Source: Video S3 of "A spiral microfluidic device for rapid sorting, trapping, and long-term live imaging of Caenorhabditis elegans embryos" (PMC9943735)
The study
The authors build a transparent PDMS-on-glass chip with a spiral channel that sorts C. elegans embryos from a mixed population and holds them in side cavities on the outer wall. They use it to film embryos under controlled flow and chemical conditions.

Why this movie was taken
It is part of the basic test of the device, following a trapped embryo kept in M9 buffer. The text describes a wild-type embryo in buffer without flow at 23 °C, imaged in bright field (20×, NA 0.45); the movie caption itself gives only M9 buffer, so genotype and flow are taken from the text. There is no fluorescent marker. The dark outlines are the walls of the side cavity; its front section is 20 µm wide and its narrowest part 15 µm, and an embryo is about 30 µm in diameter. After a title card, a single view carries a printed stage label with time in minutes and a running clock, which reads about 640 min at the end. Frame interval and scale bar are not stated.

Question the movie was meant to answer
How do the shape and movement of an embryo held in the trap change over time, if at all, and is its development normal?

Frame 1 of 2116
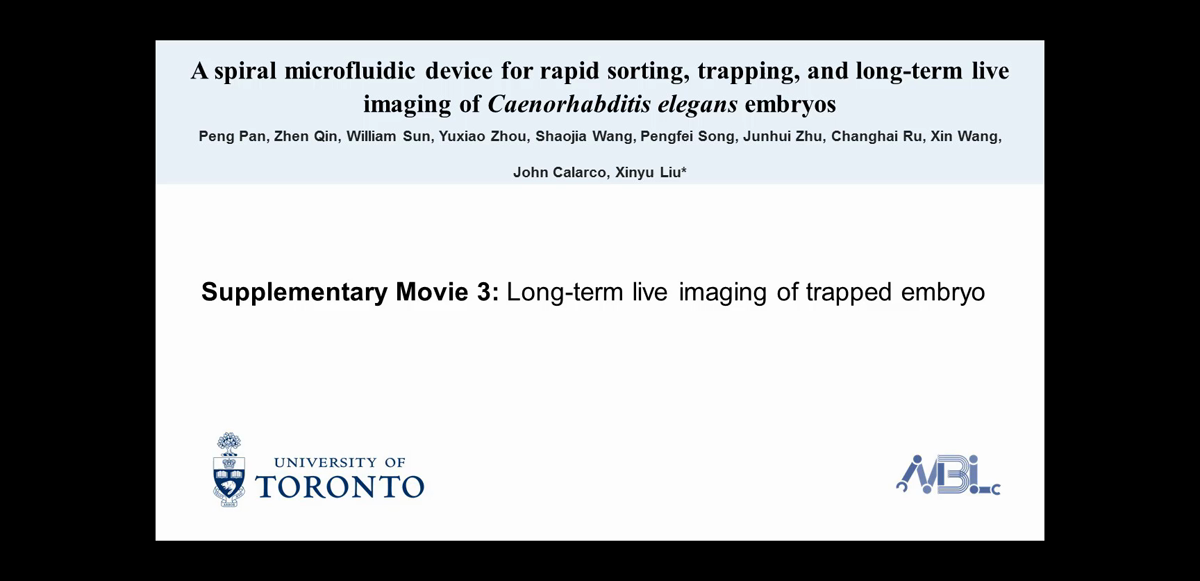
The system is a single C. elegans embryo, a self-contained animal-in-the-making inside a stiff chitin-containing eggshell with a permeability barrier beneath it. It draws on maternally supplied yolk, so plain M9 buffer can sustain it, provided oxygen reaches it and temperature is suitable. From other work, its cells divide in a nearly invariant lineage, gastrulate, and enclose themselves in epidermis. Actomyosin contraction in the epidermis then squeezes the ball of cells into a worm, and body-wall muscle begins twitching as elongation proceeds. Muscle activity is needed to elongate beyond about twofold; the folded larva later secretes cuticle and hatches. At around 23 °C this takes roughly half a day, so a 640-minute record could cover much of it, depending on the starting stage.

The experiment asks whether being held in a side cavity, against an end narrower than the embryo, disturbs that programme. The eggshell should bear most of any load, but squeezing or poor gas exchange could plausibly slow, distort or arrest development. Without fluorescence, yolk granules, cell boundaries and body outline must report stage, and movement must report muscle function.

This opening frame is only a title card announcing long-term imaging of a trapped embryo, so the embryo's stage, shape and health cannot yet be judged.

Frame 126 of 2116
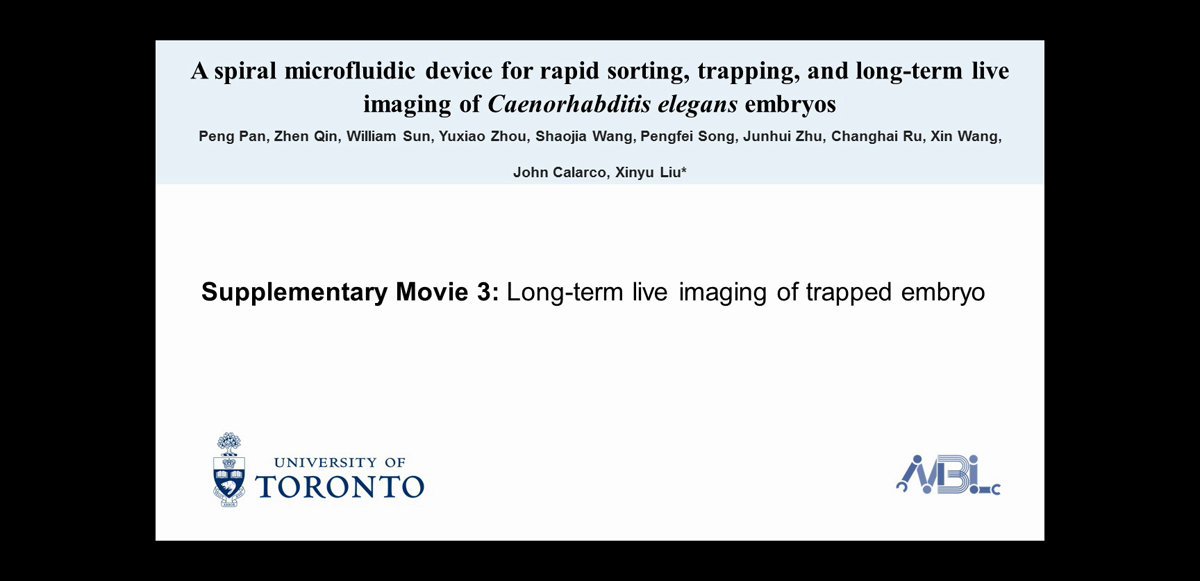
The embryo has not yet come into view: the title card stays up throughout this interval, so nothing can be said about its stage, its shape in the cavity or whether its cells are dividing. No developmental time should be counted against these frames either. The embryo's progress has to be read from the running clock once the recording itself starts, and the first view of it will set the starting stage against which any slowing, distortion or arrest in the trap can be judged.

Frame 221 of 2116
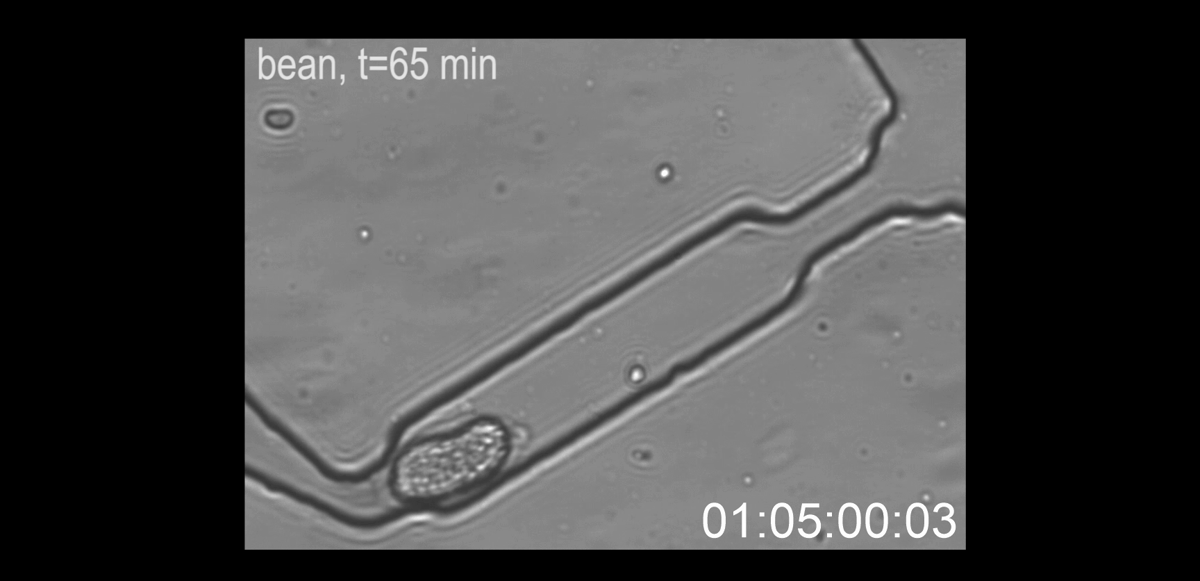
The embryo is moving from gastrulation into early morphogenesis: labelled gastrula at 0 min, when its outline is a plain oval, it is called bean at 35 and 65 min, and its granular body already has a shallow dent along one flank at 35 min. At 65 min the dent lies nearer the free end, so the body has probably also rolled or been reshaped between the two clips. In other embryos, the epidermis encloses the ventral side around this time, and circumferential actomyosin contraction then starts to lengthen the body. That is probably under way here, though the epidermis cannot be resolved.

The longer profile at 35 min should not be read as elongation. The eggshell fixes the outer length, and the embryo has swung into line with the cavity, so it has probably rolled or tilted as a whole. The brighter granules at 65 min come with a focus shift.

Within the clips at 0 and 35 min the embryo lies still, as expected before muscle twitching. It rests against the narrow end and was free to turn, so it is not tightly wedged.

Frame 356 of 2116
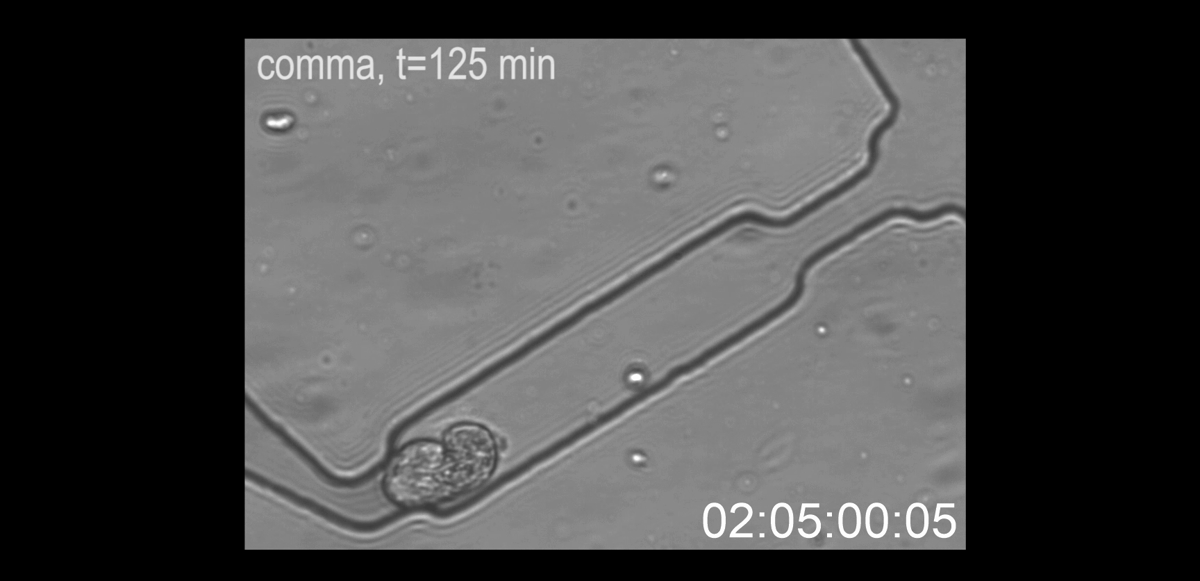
The embryo has begun turning from a ball of cells into a worm: the flank dent seen at 65 min is a distinct notch by 95 min, and by 125 min, now labelled comma, it is a deep cleft between two lobes. The larger lobe, at the narrow end of the cavity, is probably the head and the smaller one the tail curling ventrally. In other embryos, myosin contracts mainly in the lateral epidermis while circumferential actin bundles in dorsal and ventral epidermis help turn that squeeze into lengthening. Because the shell limits outer length, a growing body must bend.

A roll could expose the cleft more clearly, and the embryo has shifted slightly, but progressive deepening on the same flank favours real morphogenesis. The body holds its shape within each seconds-long clip, so the change is slow and shows no muscle twitching. Reaching comma in the expected order argues against arrest in the trap.

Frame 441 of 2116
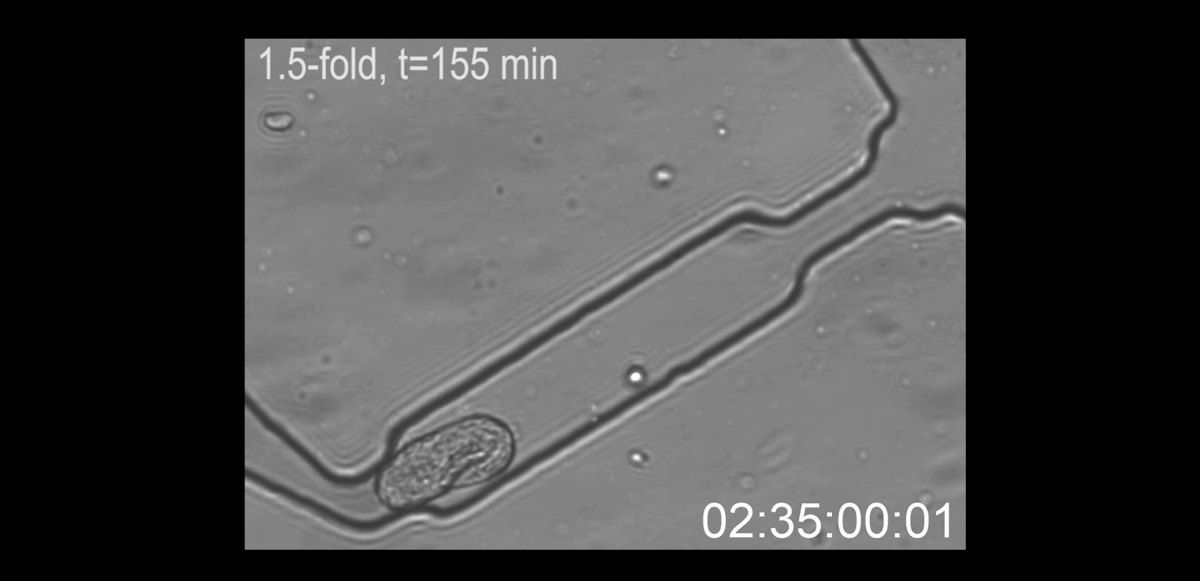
The embryo is lengthening into a worm and has reached the stage labelled 1.5-fold at 155 min: the stubby tail lobe of 125 min now looks like a bent rear body, turned at the end away from the narrow part of the cavity and folded back along the ventral side. The epidermal squeeze is probably still driving this. In other embryos, comma to 1.5-fold takes about half an hour at similar temperatures, so the trap shows no sign of slowing it.

The fold now faces the opposite cavity wall from the comma cleft, so the embryo has probably rolled roughly half a turn about its long axis, either inside its shell or with it. The longer outer profile probably reflects this reorientation, including some tilt, because the shell limits true outer length.

The embryo was still throughout the 125 min clip, so the turn fell in the unrecorded gap. First muscle twitches are expected around this stage, but none is visible yet.

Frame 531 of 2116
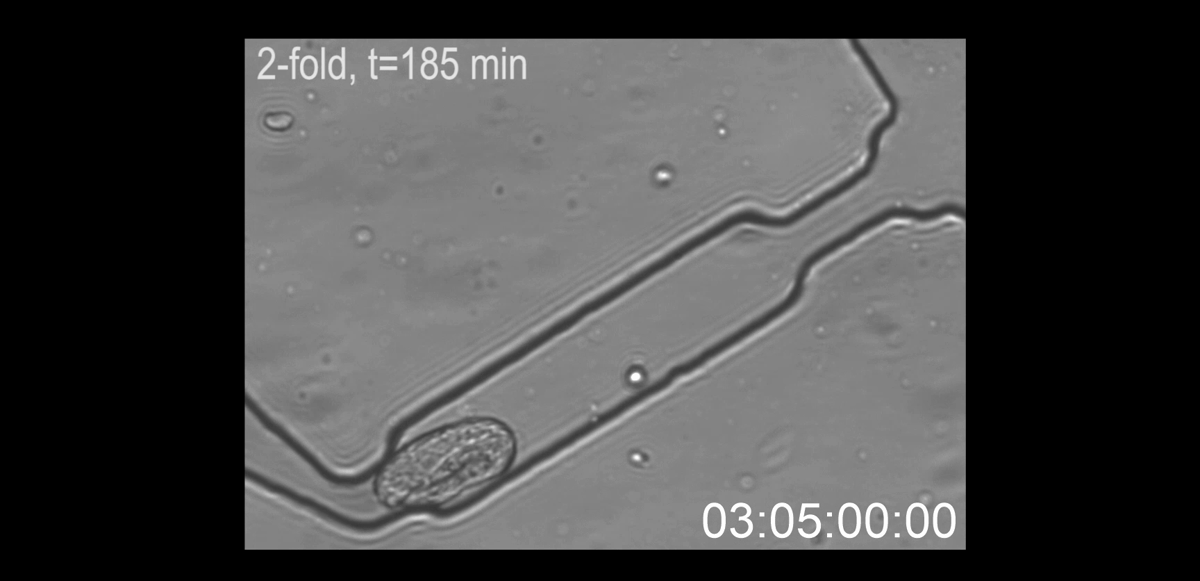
The embryo has roughly doubled its body length along the head-tail axis, judging by its 2-fold label at 185 min. The shell it lies in is barely longer than at 155 min, so the extra length has gone into folding. The open ventral cleft has become a narrow dark seam running lengthwise inside an almost full oval, as expected if the lengthening tail has slid forward alongside the head and trunk. A further roll could also hide the cleft from the side, so the seam supports the label without measuring length.

Epidermal actomyosin probably still supplies most of the force. From other work, this is the checkpoint for muscle: embryos without working body-wall muscle stop near twofold. The embryo lay still through the roughly three-second clip at 155 min, too short to exclude intermittent twitches, and a single view at 185 min cannot show movement. Timing still looks normal; passing twofold would be evidence that its muscle works.

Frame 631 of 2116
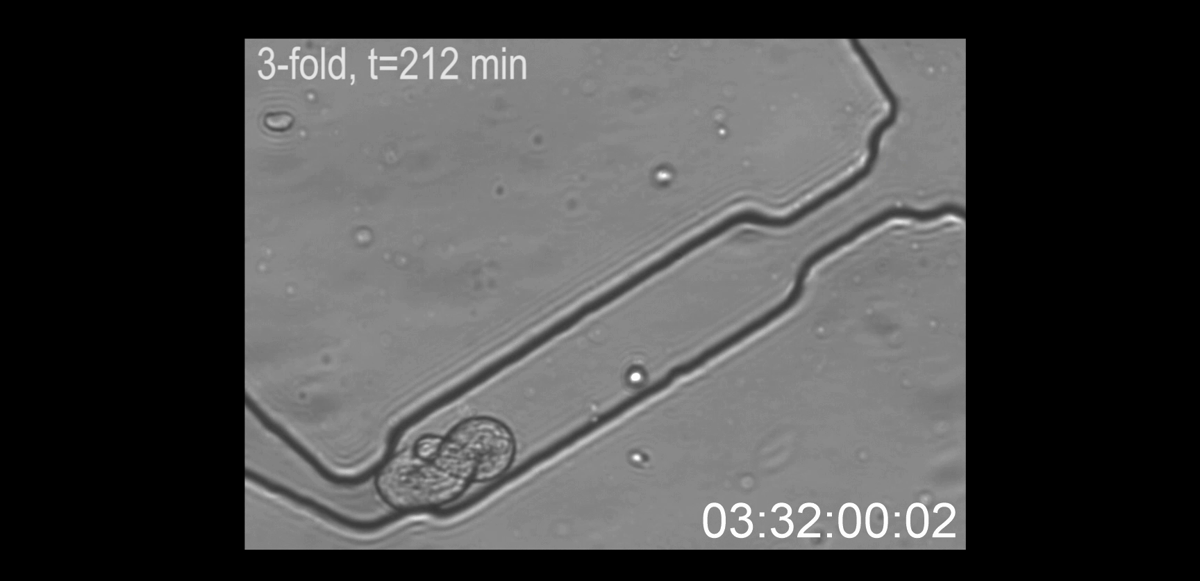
The embryo's body-wall muscle now appears to be working. During the 185 min clip, the granules and the dark seam between body folds shift back and forth while the eggshell stays put, so the body is moving inside its shell. Earlier clips showed no such motion. The movement is too fast for epidermal elongation and fits early muscle twitching, although the clip's true playback speed is not stated.

By 212 min the embryo is labelled 3-fold, and its body lies in overlapping loops, with a small rounded profile between two larger ones that is probably the tail or a narrow bend. Passing twofold is the evidence for functional muscle I was waiting for. In other embryos, muscle tension pulls on epidermal hemidesmosomes, which signal to help the epidermis remodel and keep lengthening. That coupling is probably intact here. Reaching this stage within 27 min of the 2-fold view shows no slowing in the trap, though the labels are coarse.

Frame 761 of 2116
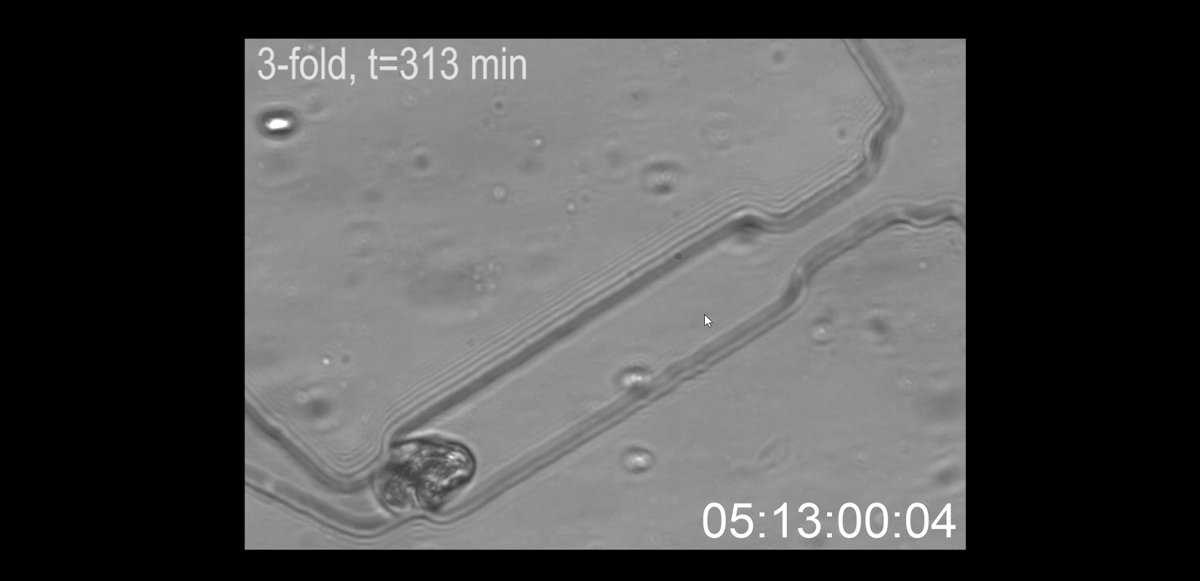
The embryo's body-wall muscle now moves whole loops of the body. During the 212 min clip, the overlapping folds slide across one another and the border between them shifts from view to view, while the rounded outer end stays nearly fixed against the unseen shell. The small rounded profile also narrows, rounds up and rejoins its neighbour, which fits a tail tip swinging or rolling. Alternating contraction of dorsal and ventral muscle probably drives this, somewhat more strongly than at 185 min and with far larger folds to show it.

By 313 min the embryo is still labelled 3-fold, but its body looks tightly packed, with streaked folds in place of the open loops. Elongation is probably finishing, and in other embryos the epidermis secretes the first-stage larval cuticle around this time, helping to hold the worm's shape. The shorter profile more likely means the embryo tipped than that it shrank; refocusing adds to its dark contrast. Movement at 313 min cannot be judged from a single view.

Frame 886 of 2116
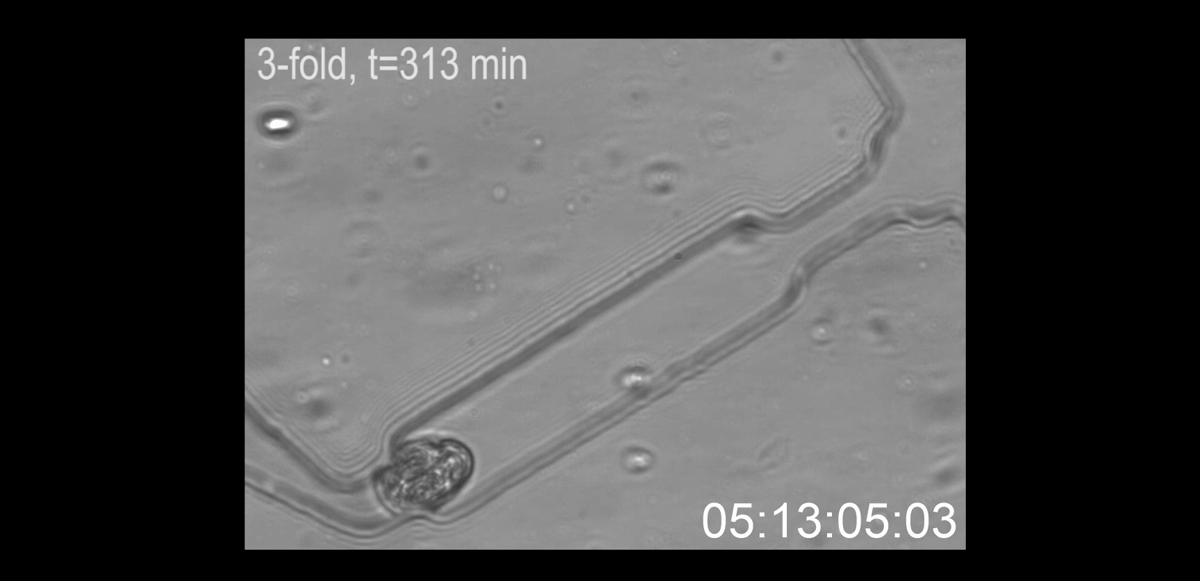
The embryo is writhing inside its shell, which settles the question of movement left open at 313 min: its body-wall muscle is still working about 100 minutes after the previous clip, about as actively as at 185 min. Over about five seconds on the printed clock, the streaked folds rearrange from view to view. The dark gap between body loops closes, the folds spread more evenly through the oval, and a curved border then appears near the rounded end. That end barely moves, so the worm is sliding and probably rolling within the shell rather than being shifted by fluid.

The cavity walls keep the same focus while the dark patches change, so changing posture explains more of that contrast than the refocusing I suggested. In other embryos, this early movement, dominated by flipping between dorsal and ventral coils, does not need synaptic transmission (PMC9448323), and the maturing nervous system later coordinates it; this view cannot separate the two. The sustained movement argues against damage from trapping or severe oxygen shortage.

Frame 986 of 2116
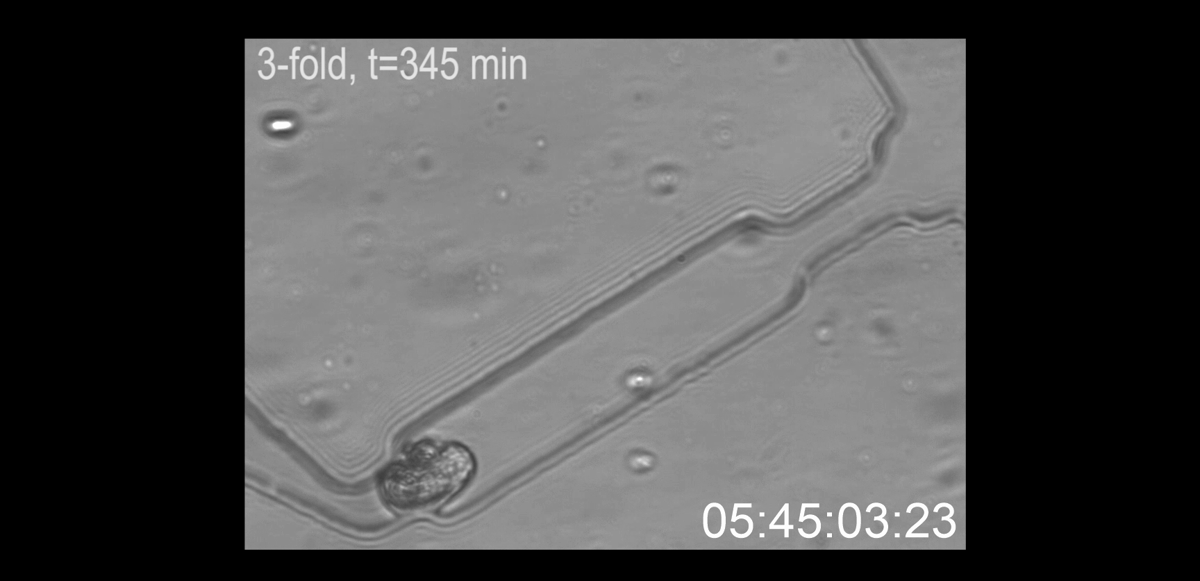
The embryo is still moving within its shell, but only about half as much as at 313 min, and its muscle is repositioning one part of the body more than the whole. A small rounded profile beside the cavity wall, probably the tail or a bend seen end-on, stays distinct for the first second and a half of the 345 min clip, blurs into its neighbour at about two seconds, then rounds up again. Granules in the larger folds shift mainly in this second half, while the outer end stays almost fixed. Focus is unchanged since 313 min, so the drop is real, but a clip of about four seconds cannot distinguish a lasting decline from a pause between bouts. In other embryos, a relatively inactive phase follows the early twitching (PMC9448323), which could be what has begun here.

The body has also settled into a different fold arrangement since 313 min, consistent with continued turning during the unrecorded half hour. Its unchanged 3-fold label does not imply arrest: in other embryos, elongation levels off here while tissues mature and cuticle forms. The coarse bright granules near the free end could belong to the intestine, though bright field cannot establish that.

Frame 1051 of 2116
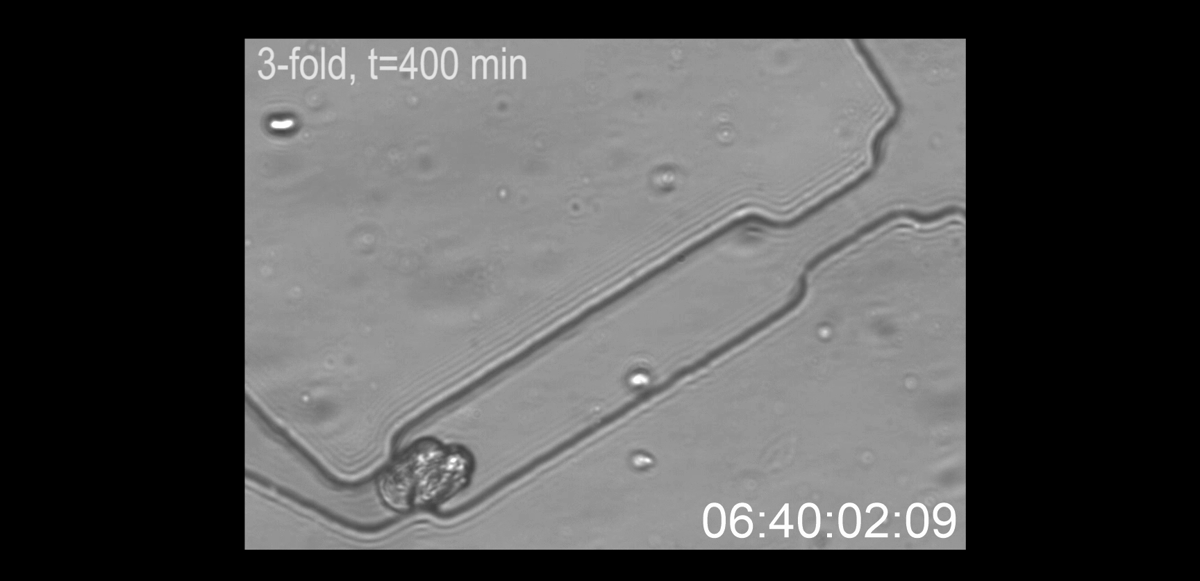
The embryo has repacked its body since 345 min but moves only slightly in this clip. At 400 min, two or three rounded loops bulge at the free end and along the cavity wall, and a dark cleft between folds opens on the opposite flank. That arrangement must have formed during the unrecorded 55 minutes, so muscle was probably still turning the worm in its shell.

Over about two seconds the granules inside the loops shift and become more streaked around one second, while the loops, cleft and outer outline hold their places. This fits small contractions or slight rolling, as weak as at 345 min. In other embryos, a relatively inactive phase separates the early flipping from the later, nerve-driven movement, and it does not depend on synaptic transmission (PMC9448323). Low movement in two successive clips fits that phase, though clips this short cannot exclude chance pauses. The brighter granules partly reflect refocusing, since the cavity walls sharpened too, and do not show yolk or gut changes. The intact folded body argues against collapse in the trap.

